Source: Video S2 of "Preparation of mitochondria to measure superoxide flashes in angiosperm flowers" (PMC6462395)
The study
The authors isolate crude mitochondria from small samples of floral tissue (petal and pistil) of two non-transgenic plants, Magnolia denudata and the lotus Nelumbo nucifera, and use fluorescent dyes to image superoxide and membrane potential in them.

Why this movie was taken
It is the example recording of mitochondrial membrane potential. Isolated mitochondria, not whole cells, were spun onto poly-L-lysine-coated glass and given 50 nM TMRM and 5 mM succinate as respiratory substrate. TMRM (red) is a dye that accumulates in mitochondria according to their membrane potential; the authors read a fall in its fluorescence as a loss of potential. Confocal imaging, single panel, 512 × 512 pixels, 100 frames. The methods give 50–60 frames per min for a typical recording, so roughly 1–1.2 s apart and about 100–120 s in all; no clock or scale bar is printed. The caption does not say which species or tissue is shown. Room temperature (24–26 °C).

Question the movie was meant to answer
How does the TMRM signal of individual isolated mitochondria behave over the recording?

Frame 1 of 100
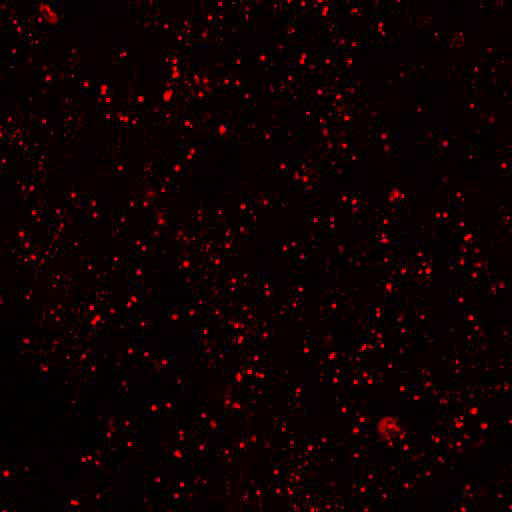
These are mitochondria freed from flower cells and stuck to glass, so each one must energise its own inner membrane without cytosol, cytoskeleton or a connected network. Succinate feeds electrons through complex II into the ubiquinone pool. From there, complexes III and IV pass them to oxygen and pump protons out, leaving the matrix electrically negative. Plant mitochondria can also send electrons through alternative oxidase, which pumps no protons, and proton leak or ATP synthase can draw the potential down. TMRM, a permeant cation, follows that voltage into the matrix, so the recording asks whether each organelle holds its potential, loses it or fluctuates.

At the start, many mitochondria appear to be polarised: hundreds of separate puncta hold TMRM well above a dark surround, as expected if the dye is concentrated inside intact inner membranes. The puncta differ widely in brightness, which may reflect different potentials but also mitochondrial size, clustering or height above the focal plane. One frame cannot separate these, so each mitochondrion is best compared with itself over time. A few much larger, diffuse bodies are probably mitochondrial clumps or other tissue fragments that bind dye, since this is a crude preparation. Fully depolarised mitochondria could be present but too dim to see.

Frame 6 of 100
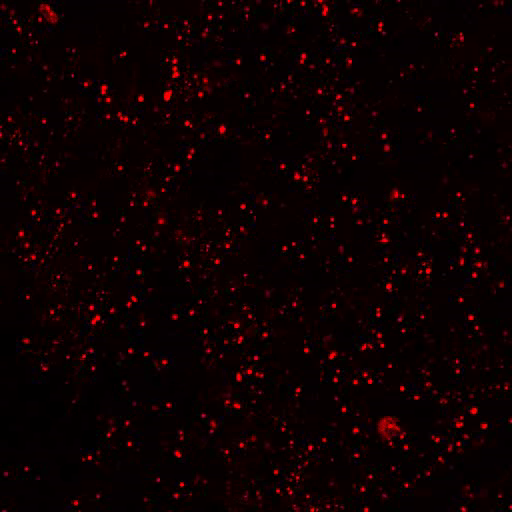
Most mitochondria keep their inner membranes polarised over these five or so seconds, since the majority of puncta retain TMRM at unchanged positions. A small minority lose signal one at a time. In the lower part of the field, one member of a side-by-side pair holds steady and then dims sharply within a single frame, while its partner stays bright. A close pair near the centre instead fades over two or three frames to a faint blur. A few other puncta brighten or newly appear.

Photobleaching or a loss of succinate should affect neighbours together, so these scattered drops point to events in single organelles. A probable cause is a sudden rise in inner-membrane permeability or proton leak that lets the potential collapse and TMRM escape. Detachment or movement out of focus could also erase a punctum, and is a real alternative for the blurring pair. None of the clearest losses has recovered yet, so it is too early to call them reversible flickers.

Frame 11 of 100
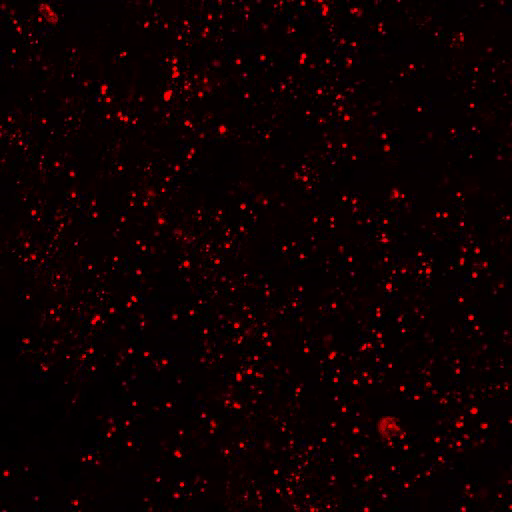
The mitochondria keep behaving as independent electrical units, and a few now complete a full cycle of discharge and recharge. At the lower left edge, a mitochondrion that was bright at the start and had lost nearly all its TMRM by frame 4 regains it in steps and is strongly stained again by about frame 8. One near the centre, lost at frame 4, is back in the same place by frame 10. Return at an unchanged position fits a retained organelle whose proton pumping has rebuilt the potential, so these early losses were reversible.

Other mitochondria are still discharging. Upper left of centre, one bright mitochondrion holds its dye for most of the interval, then drops to a faint spot by frame 10 while its neighbours stay bright. Another, above the centre, fades within about two frames and leaves a residue. TMRM takes time to leave and re-enter the matrix, so the voltage may change faster than the fluorescence. Gains alongside losses argue against bleaching or substrate exhaustion as the main cause.

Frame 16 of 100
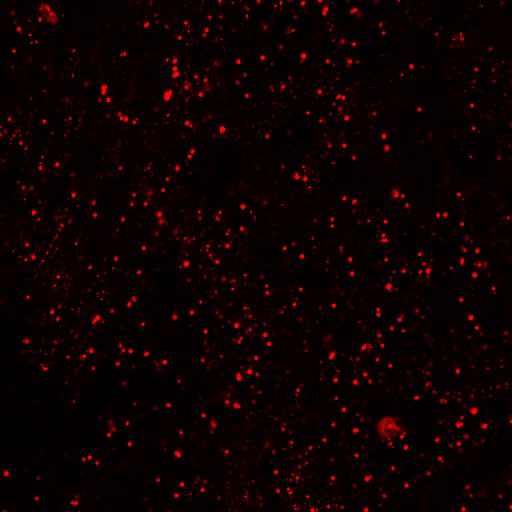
Single mitochondria keep switching in both directions while most stay polarised, and adjacent ones do not follow each other, so no wave of depolarisation passes between these organelles. Left of centre, one member of a close pair loses nearly all its TMRM while the other keeps its dye. Near the centre, another drops to a faint spot and remains dim; one farther down loses its dye within about two frames.

Recovery is now clearer. The close pair near the centre that blurred at frame 4 has regained both members by frame 13, and mitochondria near the left edge and lower left that had discharged at frames 3–5 are bright again by frames 13–16. A low state of roughly ten frames followed by recharging fits a leak that opens and then closes again, with succinate-driven pumping restoring the potential. Left of centre, a spot beside an already stained mitochondrion also brightens, but its neighbour dims somewhat, so this one could be a moving organelle.

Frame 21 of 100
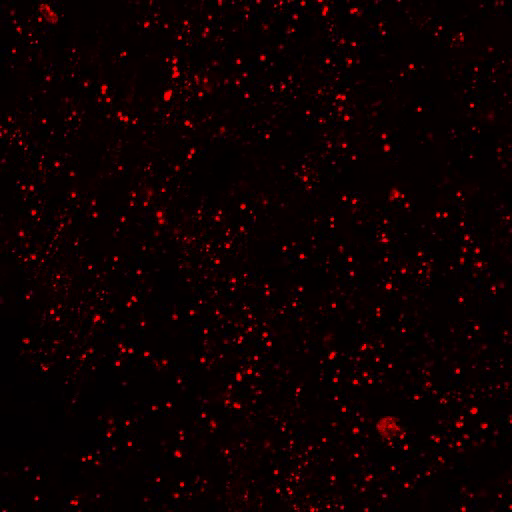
Mitochondria continue to lose potential individually, and their TMRM leaves at different speeds. Left of centre, a strongly stained mitochondrion fades over two or three frames and is gone by frame 19. In the cluster above the centre, one of two adjacent mitochondria loses dye over about three frames, leaving a blur, while its neighbour keeps its stain. Above and left of centre another fades to a faint residue by frame 21.

The mitochondrion at the lower left edge, which had already discharged and recharged once, loses most of its TMRM again at frame 21, so a single organelle can depolarise repeatedly. About eleven others regain dye at their old places in these five frames, including one left of and below centre that had been dark since frame 4. Repeated, reversible loss points to a leak that opens and closes more than to rupture of the inner membrane. Light may contribute: in heart cells, TMRM illumination generates ROS that opens permeability pores (PMC9146742), although in isolated heart mitochondria stronger excitation did not raise the rate of transient depolarisation (PMC8278022).

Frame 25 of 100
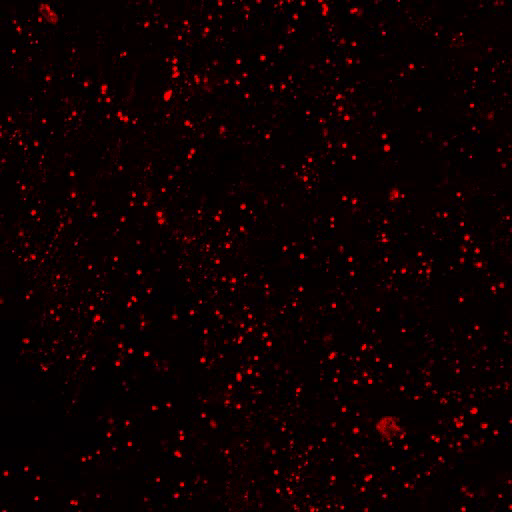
Potential remains under the control of each organelle, and about as many mitochondria recharge as discharge. Right of centre, a strongly stained mitochondrion weakens at frame 24 and is nearly gone by frame 25, though nearby ones stay bright. Just below it, one of two touching mitochondria loses dye by frame 23 while its partner persists. Farther up, another fades over about two frames but leaves a faint spot in place, which fits dye escaping from a retained organelle better than detachment.

Recharging is gradual. In the cluster above the centre, a dim mitochondrion gains TMRM from about frame 23 and is bright by frame 25. Near the lower left edge, one that had been dark since frame 11 strengthens steadily over frames 21–24, and the mitochondrion at the edge itself recovers by frame 25 from its second discharge. Right of centre, one shows a brief dip, dimming at frames 22–23 and restored by frame 25. Both long and short low states therefore end in repolarisation at the same place.

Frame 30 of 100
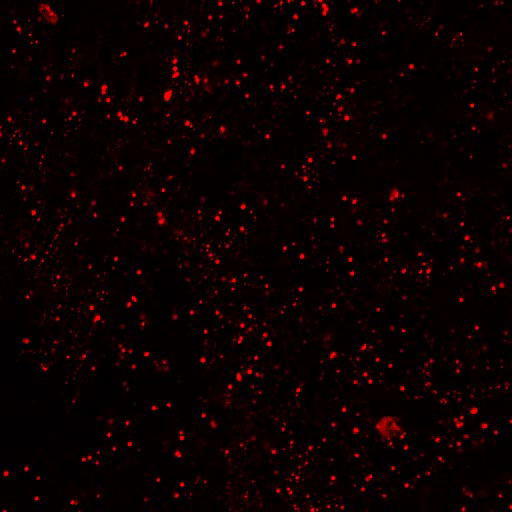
Individual mitochondria keep losing potential at staggered moments while others regain it. Upper right of centre, the lower of two strongly stained neighbours is gone by frame 26, while the upper stays bright. In a touching pair left of this, the lower member disappears by frame 27 and its partner persists. A fourth, near the top, keeps its dye through frame 28 and then falls to a faint residue in place, which favours dye release over detachment.

Above the centre, the mitochondrion that lost its TMRM at frame 9 has been partly stained since and is bright again by frame 30, so it repolarised slowly and in place. At least five others also return in this interval after low states lasting from three to about eighteen frames.

Such cycles have precedent: transient depolarisation of individual mitochondria has been seen from plants to mammals, and isolated heart mitochondria show repeated, unsynchronised cycles of rapid depolarisation and repolarisation (PMC8278022). These flower mitochondria probably behave in the same way, although some losses may prove lasting.

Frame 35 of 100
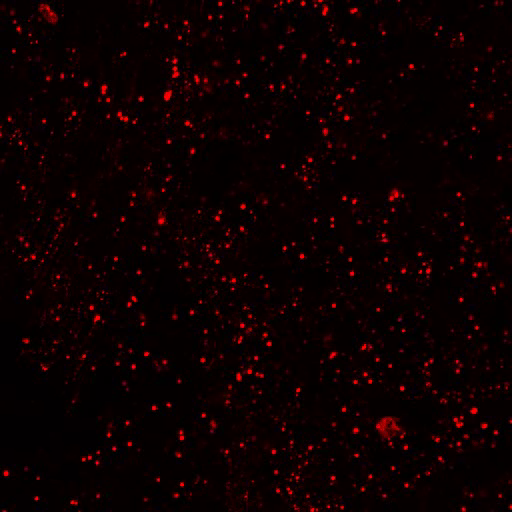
Individual mitochondria still lose and gain potential at separate moments, so membrane leak, not a shared shortage of succinate, probably sets each loss. Above and left of centre, a larger strongly stained body, possibly a small cluster, drops to a faint blur by frame 31. It had already dimmed at about frame 22 and recovered by frame 26, so this is its second loss. Near the left edge, another holds TMRM until frame 32, then disappears by frame 33. Right and above centre, a further one keeps its dye through frame 34 and falls to a faint residue in the last step.

Recharging is slower. Upper left of centre, the mitochondrion that collapsed at frame 10 has been dark for about twenty frames and now regains TMRM over several frames, bright by about frame 32. Another right of and above centre, beside a stable pair, also strengthens in place. Pumping must have stayed competent through the long low state, with only the leak holding the potential down.

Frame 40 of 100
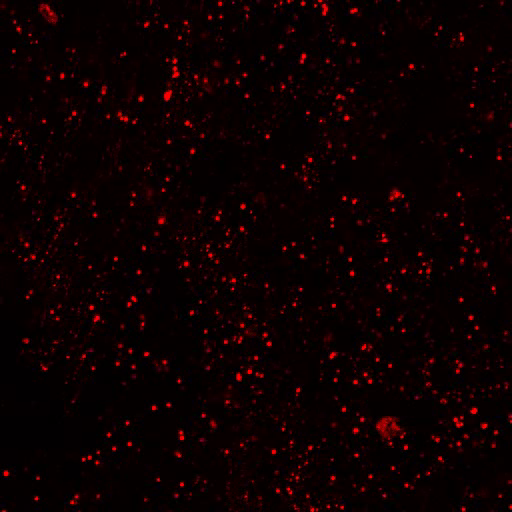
Mitochondria continue to lose potential singly and at different rates. Above and right of centre, a strongly stained mitochondrion keeps its TMRM through frame 39 and is gone by frame 40, while most nearby organelles stay bright. Farther down, one beside a stable pair, which had recharged only at about frame 33, holds dye until frame 37 and vanishes by frame 38. Another, upper right, fades in small steps and leaves a faint residue, as a modest leak or gradual dye exit would produce.

Recovery is widespread in these frames: about eighteen mitochondria that had gone dim earlier are bright again at their old positions. Right of and just below centre, the one lost at frame 25 is restored by frame 39, and left of centre, the one lost at frame 18 is back by frame 36. Another, right of centre, recharges over frames 37–38 after a loss at frame 28. Succinate-driven pumping can therefore rebuild potential after ten to twenty frames without it.

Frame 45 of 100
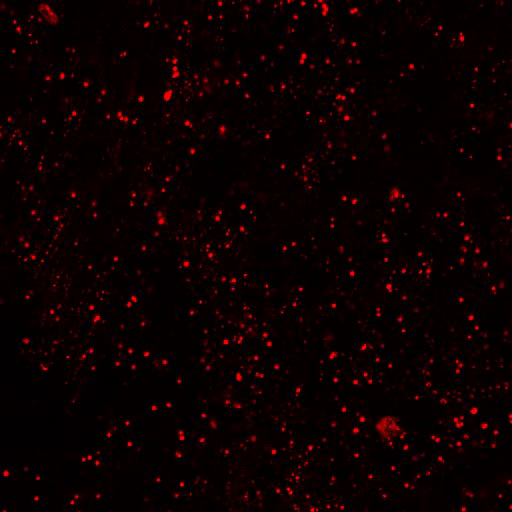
Succinate-driven pumping still recharges single mitochondria while others discharge, so at the level of each organelle the potential changes in both directions. In the lower part of the field, right of centre, a mitochondrion that went dark at frame 20 regains TMRM by about frame 43. Close by, the member of a touching pair lost at frame 23 returns beside its partner at the same time. Above and left of centre, the larger body that dropped out at frame 31 sharpens again from about frame 42 and is bright by frame 45. This is its second return to the same place, so reversible loss fits better than a new arrival, though its blurred start leaves some role for focus.

Losses remain unsynchronised. In the lower left, one mitochondrion disappears by frame 42 while its neighbours stay bright, and another in the cluster above the centre dims at about that time. Below centre, one of two adjacent mitochondria fades after frame 43 while its partner holds.

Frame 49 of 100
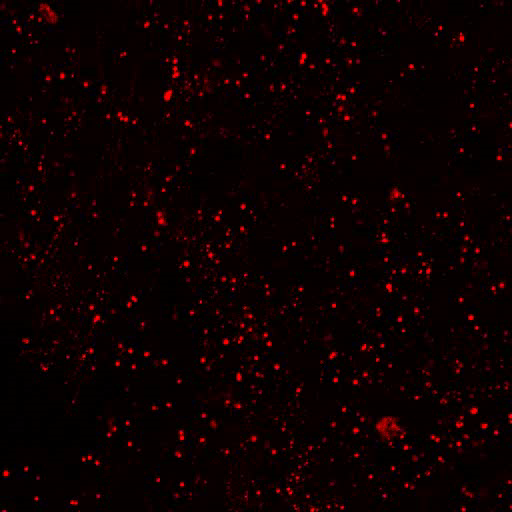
Recharging is the clearest behaviour now, with several mitochondria rebuilding potential over seconds, each on its own schedule. Below and right of centre, one that had been dim since about frame 18 gains TMRM in steps from about frame 46 and is bright by frame 48. Beside a stable bright pair nearby, another, dark since frame 19, strengthens by frame 47 and holds. A third, near the right edge, brightens steadily from frame 46. These are organelles returning to places they held when bright earlier, so pumping has overtaken leak again; the gradual rise may partly reflect slow dye uptake.

Losses continue alongside. Below this group, one of several neighbouring mitochondria is gone by frame 47 while the others stay bright. Above and left of centre, the larger stained body that had returned at about frame 44 falls to a faint blur by frame 48. It has now lost its dye three times and regained it twice, so repeated pulsing in one body is likely, although its blur keeps a focus change possible.

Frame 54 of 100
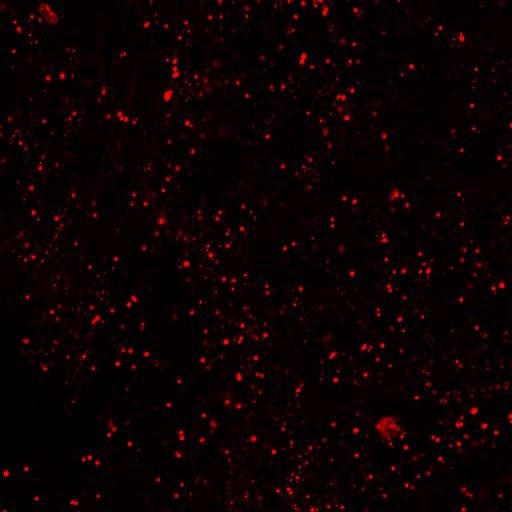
Loss of potential outweighs charging over these seconds, with nearly twice as many drops as gains, yet each mitochondrion still fails on its own schedule. Right of centre, one holds its TMRM through frame 51 and has lost it by frame 52. Higher up, another disappears by frame 53. Lower in the field, two more keep their dye through frame 53 and drop out together at frame 54; bright neighbours between and around them argue against a spreading signal, so the shared timing is probably chance.

Most of these drops take one or two frames, which fits the sudden opening of a large leak. The many earlier organelles that reappeared where they had vanished make detachment an unlikely general explanation, even where little residue is seen. Cumulative light-induced ROS or ageing after isolation could tilt the balance if losses go on exceeding gains.

Recovery is rarer here but persists: right of and below centre, the member of a touching pair that had dimmed again at frame 48 is restored by frame 52, and one near the top, dim since frame 40, returns by frame 51.

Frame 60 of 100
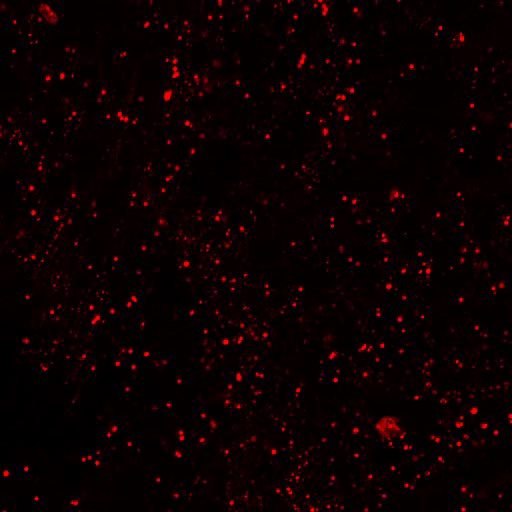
Mitochondria still lose and rebuild potential one by one, without a shared collapse, so leak within each organelle probably outweighs any general failure of succinate respiration. Right of and just below centre, a strongly stained mitochondrion holds its TMRM through frame 58 and is gone by frame 59. This is the organelle that dipped briefly at frames 22–23, so one mitochondrion can show both a partial dip and a deep loss. Near the centre, one of a side-by-side pair disappears at about frame 58 while its partner stays stained. Lower in the field, another drops at about frame 56 to a faint residue in place, evidence for dye release from a retained organelle.

Recharging continues. Above and right of centre, the mitochondrion that vanished at frame 40 is bright again by frame 56, and left of and below centre, one that dimmed at about frame 41 has strengthened by frame 55. About nine organelles complete such a cycle in these frames, each at its original position.

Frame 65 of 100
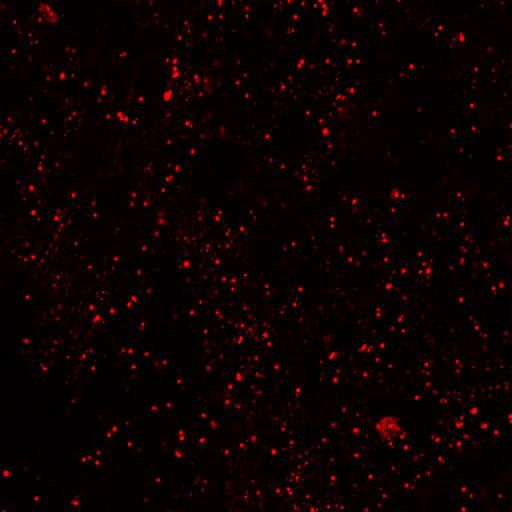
Mitochondria go on discharging and recharging singly, so after more than half the recording each still balances its own proton pumping against its own leak. Below and left of centre, a strongly stained mitochondrion keeps its TMRM through frame 62 and has lost it by frame 63, while a neighbour just to its right stays bright. Farther left, one in a small group drops out a frame later. Such fast losses fit the sudden opening of a leak.

About fifteen mitochondria recover in place. Upper left of centre, the one that lost its dye at frame 10, recharged at about frame 31 and fell again at frame 47 is bright for a third time by frame 64. In the lower left, another that had dropped at frame 50 is stained again by frame 65. In the cluster above and right of centre, several faint puncta brighten over the same few frames, one of them dark since frame 48; they could be a clump responding together, but a local focus shift is equally plausible.

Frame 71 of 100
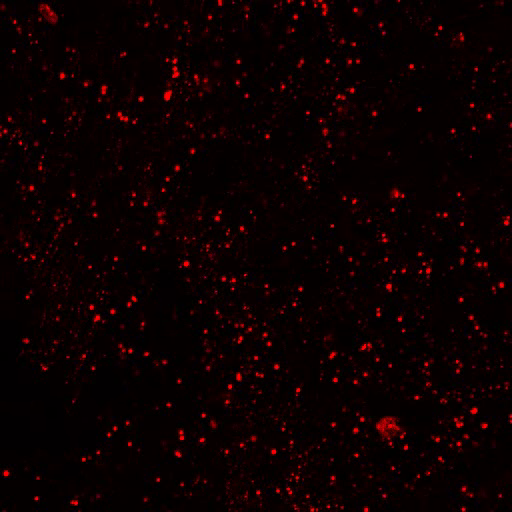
Potential still turns over one mitochondrion at a time, with losses and gains both widespread, so respiration on succinate has not failed as a whole. Right of and below centre, a mitochondrion beside a stable cluster keeps its TMRM through frame 70 and has lost it by frame 71, while the cluster stays bright. Above and left of centre, another drops to a faint residue in place, which favours dye escape over detachment. One near the left edge, lost at frame 33 and restored at about frame 44, also dims strongly again.

Recharging is just as common: about twenty mitochondria regain TMRM where they had lost it. Just right of centre, the member of a side-by-side pair that disappeared at frame 58 is back beside its partner by frame 69. In the lower field, the two that dropped out at frame 54, or one of them, can be compared directly: one is bright again by frame 71 and the other is still dark. Each recovery thus runs on its own clock even when the losses coincided.

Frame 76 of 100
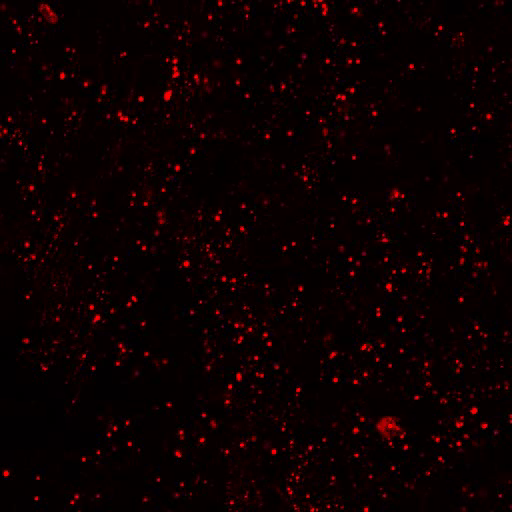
Individual mitochondria still lose potential at different speeds while others recover. Near the right edge, one strongly stained mitochondrion loses its TMRM by frame 72, whereas another below and to its left fades from about frame 74 and is gone by frame 76. The abrupt drop fits a large leak opening at once, and the slower fade a smaller leak or delayed dye exit. Both members of a pair near the right edge step down together at frame 73 but only by about a third; the compressed recording refreshes its picture at that frame, so this is poor evidence for a shared loss.

Recharging is the larger event. Right of and just below centre, the mitochondrion lost at frame 59 is back in place by frame 73. Above and right of centre, one lost at frame 53 returns by frame 75, and in the lower left, one lost at frame 64 by frame 76. Low states of about twelve to twenty frames have thus ended in repolarisation again, as leak falls below the pumping that succinate supports.

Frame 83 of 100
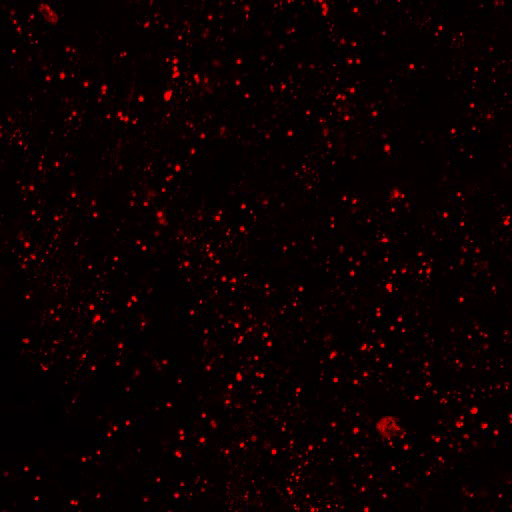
Individual inner membranes still discharge or recharge on their own schedule, and neighbours sharing the same succinate stay polarised. At frame 77 about sixteen mitochondria drop in a single step, against a usual five, but they are scattered over the field with stable ones between them, so chance or a small shared stress is more likely than a spreading signal. Above centre, one of these leaves a faint residue in place that favours depolarisation over detachment. Slightly to the right, a strongly stained mitochondrion within a group of dim ones is nearly gone by frame 78. Farther up and right, another keeps its dye until the last step before dropping out. Left of centre, one loses only about a third of its dye by frame 81, as a modest leak would produce.

About nineteen mitochondria return in place. Upper right of centre, one that vanished at frame 26 is bright again by frame 79, after more than fifty frames, and near the left edge the one lost at frame 71 has recovered by frame 77. A long low state therefore need not mean permanent collapse.

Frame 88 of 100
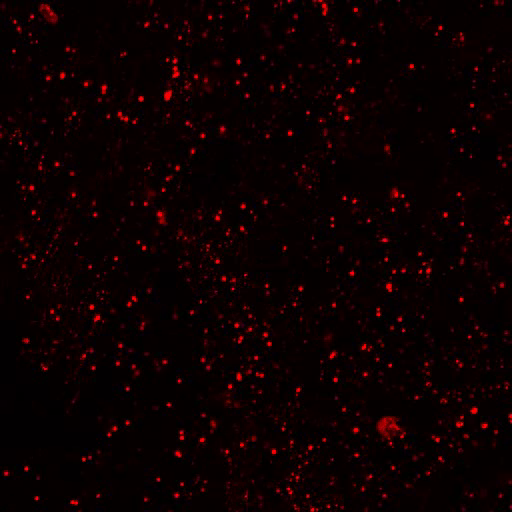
Individual mitochondria still discharge or recharge while most of their neighbours hold potential, so the balance of pumping and leak keeps shifting one organelle at a time. Above and right of centre, a strongly stained mitochondrion loses part of its TMRM at about frame 85 and then stays dimmer in place, which favours partial depolarisation over detachment. Left of centre, two mitochondria in a loose group drop together at frame 88, while a stained one close by persists. One of them had already lost about a third of its dye by frame 81, so a modest leak may have come before the full collapse.

Recharging continues. The mitochondrion at the lower left edge, which dropped for the third time at frame 83, regains TMRM in steps and is again well stained by frame 88, a complete short cycle. Above and left of centre, the larger body that has pulsed before brightens gradually from about frame 86. Its return to the same place makes slow recharging the better reading, though focus may contribute.

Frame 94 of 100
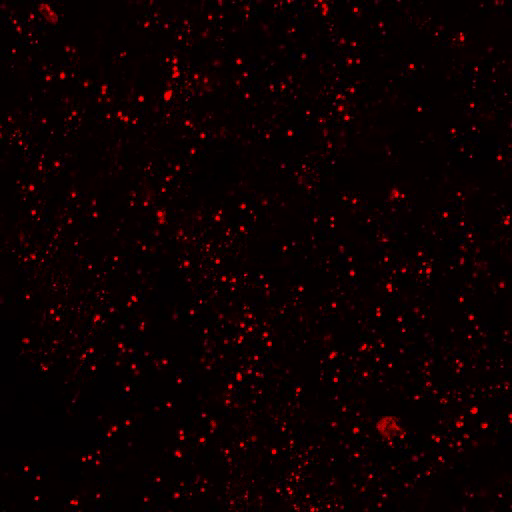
Mitochondria still lose and rebuild potential one at a time, and pumping and leak have reached no common end state this late. Left of and below centre, a strongly stained mitochondrion keeps its TMRM through frame 91 and is lost by frame 92, while the bright one just below it persists. Above and right of centre, another isolated mitochondrion is reduced to a faint residue. The mitochondrion at the lower left edge, which had just recovered, goes dark at frame 93, and the larger body above and left of centre falls back to a blur at about the same time. Both have now discharged four times, so some organelles are especially prone to leak.

Recovery is at its most frequent, with about 26 mitochondria regaining dye in place. Left of centre, one of the two lost together at frame 88 is back by frame 92. Below it, a faint mitochondrion that had been bright until frame 77 gains TMRM over about five frames and holds it. In the upper right, several others climb as gradually, as expected if pumping must outrun leak before the dye follows.

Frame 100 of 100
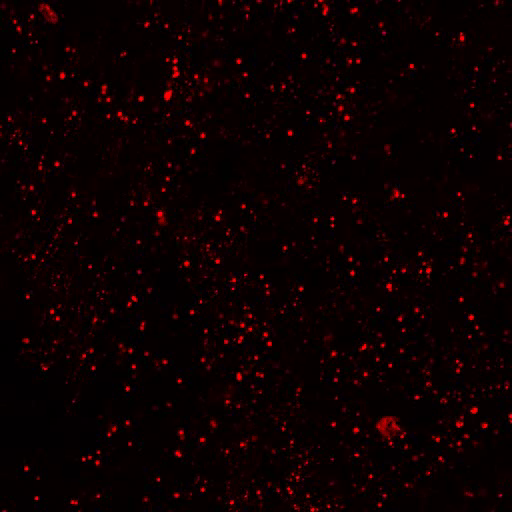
Single mitochondria keep discharging and recharging to the end, with no collective collapse. Just below centre, one of a side-by-side pair holds its TMRM through frame 97 and has lost it by frame 98, while its partner stays bright. Lower and to the left, an isolated mitochondrion drops at about frames 97–98 to a faint residue in place, so it probably depolarised and released dye without detaching. Right of and above centre, one that vanished at frame 38 strengthens from about frame 95 and stays bright, so pumping has rebuilt its potential after more than fifty frames.

Across the recording, most mitochondria are polarised at any moment, but fewer than a third stay so throughout. Of about 400 traced, roughly half lose their TMRM and later regain it at the same place, and about a fifth do so more than once. Loss usually takes two or three frames and recovery about five, with a low state of some fifteen frames between. Reversible, unsynchronised pulsing is therefore the main behaviour, driven most likely by a leak that opens and closes in each organelle. Its trigger is not shown.

